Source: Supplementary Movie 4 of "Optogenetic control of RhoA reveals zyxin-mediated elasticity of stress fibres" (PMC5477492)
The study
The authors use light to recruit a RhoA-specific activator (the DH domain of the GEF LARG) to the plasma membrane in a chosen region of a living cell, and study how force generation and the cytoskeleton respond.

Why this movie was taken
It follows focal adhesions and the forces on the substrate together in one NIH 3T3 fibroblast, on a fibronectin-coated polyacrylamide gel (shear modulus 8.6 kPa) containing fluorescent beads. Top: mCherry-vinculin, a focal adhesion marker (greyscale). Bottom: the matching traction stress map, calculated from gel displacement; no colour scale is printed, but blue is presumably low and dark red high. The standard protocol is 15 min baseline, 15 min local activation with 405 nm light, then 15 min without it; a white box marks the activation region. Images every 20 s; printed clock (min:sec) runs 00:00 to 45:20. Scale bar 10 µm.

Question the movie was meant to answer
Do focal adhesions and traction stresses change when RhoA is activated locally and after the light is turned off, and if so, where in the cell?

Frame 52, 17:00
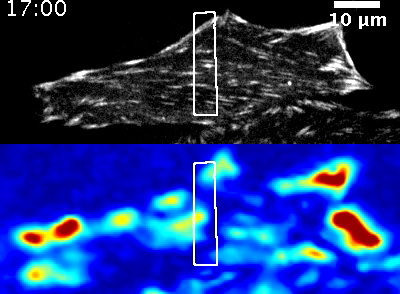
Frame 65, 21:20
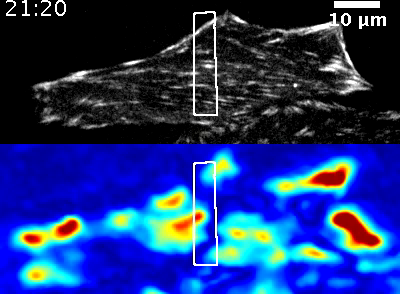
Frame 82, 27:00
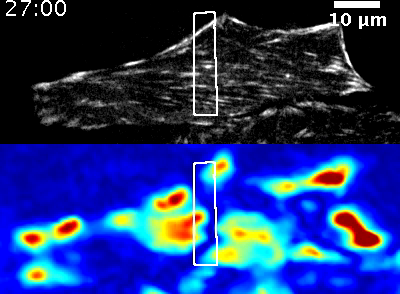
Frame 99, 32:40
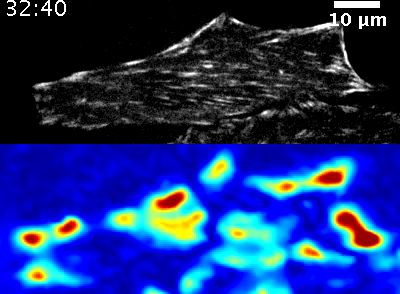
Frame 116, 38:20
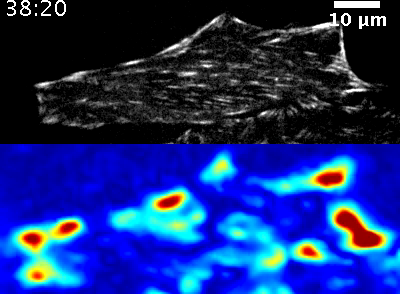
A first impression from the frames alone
Diffuse vinculin signal slowly gathers in the contracting strip while the flanks thin, then disperses. Seen: signal between plaques rises in the strip during light, falls in both flanks, and returns in the strip by about 38:00, following force in time rather than the light switch. Inference: contraction could draw cytoplasm or actin-bound vinculin inward, or the cell could thicken in the strip; alternatively, tension could recruit vinculin to actin away from adhesions. Opposite changes in strip and flanks argue for redistribution over simple brightening. A vinculin pool that reports contractile flow, separate from adhesion plaques, would be unexpected for an adhesion marker.

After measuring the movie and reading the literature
Vinculin haze gathers where the cell contracts
In the one fibroblast filmed with vinculin, the faint signal between adhesions slowly brightened in a strip made to contract with light, faded clearly on one side of it, and evened out within minutes of the light going off; the cause is untested.

What cannot be tested comes first. There is one vinculin cell and one activation, with no inert marker, no height measurement and no light-only control. The redistribution can be seen; its cause cannot.

Vinculin marks where a cell grips its substrate, and the authors used it that way: adhesion number and vinculin intensity were unaffected by local RhoA activation. The first reader noticed the faint signal between adhesions. In the strip it rises from 29 to 37 grey levels during light, while the whole cell loses about a quarter of its signal, mostly to bleaching. After correction the strip reaches 1.7 times its starting level; no equal window away from it exceeds 1.2. The left flank drops to about half and partly recovers. The right flank also drops, but after bleach correction it lies within the range seen before light and does not recover. So opposite change is established in one of two flanks. Clipped blacks make the fold changes too large.

The timing is slow. The activator, in its own movie, is half-recruited in about 0.3 min and half-gone in 0.7. The strip's vinculin takes about seven minutes to half-rise and three to half-fall. It lags traction on the way up. On the way down it is slightly ahead and returns fully, whereas traction keeps about 0.3 of its rise. This makes activator bleed-through unlikely; it resembles the course of contraction without matching force exactly.

I favour contraction gathering or thickening the cell's contents in the strip, at about even odds. Adhesions on both sides shift one to two pixels toward it and partly return, and the paper describes reversing actomyosin flow. Against this, those shifts are too small alone, and the gain is uneven and largest in rows rich in adhesions. Vinculin binding to newly built actin is a serious rival. Actin, myosin and zyxin each gain in the strip in one cell of their own, actin and zyxin sooner than vinculin. Fibre texture did not increase in the strip, though that test is weak.

The nearest paper is the source itself, which reports the gain for actin, myosin, zyxin and paxillin but scores vinculin only within adhesions. Another states that spontaneous strain sites accumulate no vinculin; a third measured only thresholded adhesions. What is left as new is a slower vinculin gain between adhesions in one cell. Comparing vinculin with an inert marker, or with a mutant that cannot bind actin, would decide between gathering and binding.

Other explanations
1. Actin-bound vinculin outside adhesions (about 33%). For: actin and myosin rise in strips in their own movies; the gain is uneven and largest near the box. Against: vinculin's half-rise (6.7-7.7 min) is later than actin (2.0-2.3) or zyxin (3.0-3.3) and nearest myosin (5.7), one different cell each. Fibre texture in the strip did not increase (0.59 to 0.48), while it rose in both flanks (0.38 to 0.55, 0.39 to 0.51); this test is weak and the strip value may be affected by the box.
2. Indirect recruitment with zyxin or paxillin to strained fibres (about 5%). For: both accumulate in this system. Against: spontaneous strain sites are stated to accumulate no vinculin.
3. Bleed-through of the YFP activator or 405 nm photoconversion (about 3%). Against: prGEF is half-recruited in 0.3 min and half-gone in 0.7 min, one cell; photoconversion was not directly tested.
4. Focus, bleaching, plaque haze, box or display effects (about 9%). Against: steady sharpness and null windows, no step in the fixed-mask trace at box on/off, bleaching would darken the strip. For: gain is largest in rows rich in plaques, so out-of-focus plaque light could add; clipping inflates size.

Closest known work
Nearest, opened: PMC5477492 (the source). Same: reversible gain of actin, MLC, zyxin and paxillin in the activated strip, with inward flow. Different and left as new: the same kind of gain for vinculin between adhesions, slower, in one cell.
PMC3749209 (opened at matching passages): paxillin and zyxin go to stress-fibre strain sites, which it says accumulate no vinculin. Different: spontaneous local strain, seconds, no RhoA stimulation.
PMC5309899 (opened at matching passages): optogenetic RhoA with vinculin-iRFP in MDCK cells; contraction gave no systematic adhesion change. Different: thresholded adhesions only.
PMC11217342 (abstract only): local KANK1-talin linkage gathers myosin and actin near one adhesion. Different: adhesion sliding, not diffuse vinculin.
PMC5384775 (abstract only): actin binding affects vinculin's stiffness response. Different: no local contraction.

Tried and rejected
Rejected: uniform brightening and random drift of local signal (null windows); box-line contamination of the fixed mask (no step); activator bleed-through by kinetics; plaque convergence as the whole cause, too small.
Withdrawn on re-check: loss in both flanks (right flank about 0.88 corrected, inside the null); unchanged strip plaque contrast during light (the filter can include the box; raw contrast 107 to 79 under light, 92 after); exact following of force.
Inconclusive: fibre texture; share of signal by column, strip 0.103 to 0.149 and x120-150 0.095 to 0.060, which cannot separate flow from exchange. The zyxin ratio is inflated by near-black flanks. Patches touching the box may bias plaque shifts toward zero.

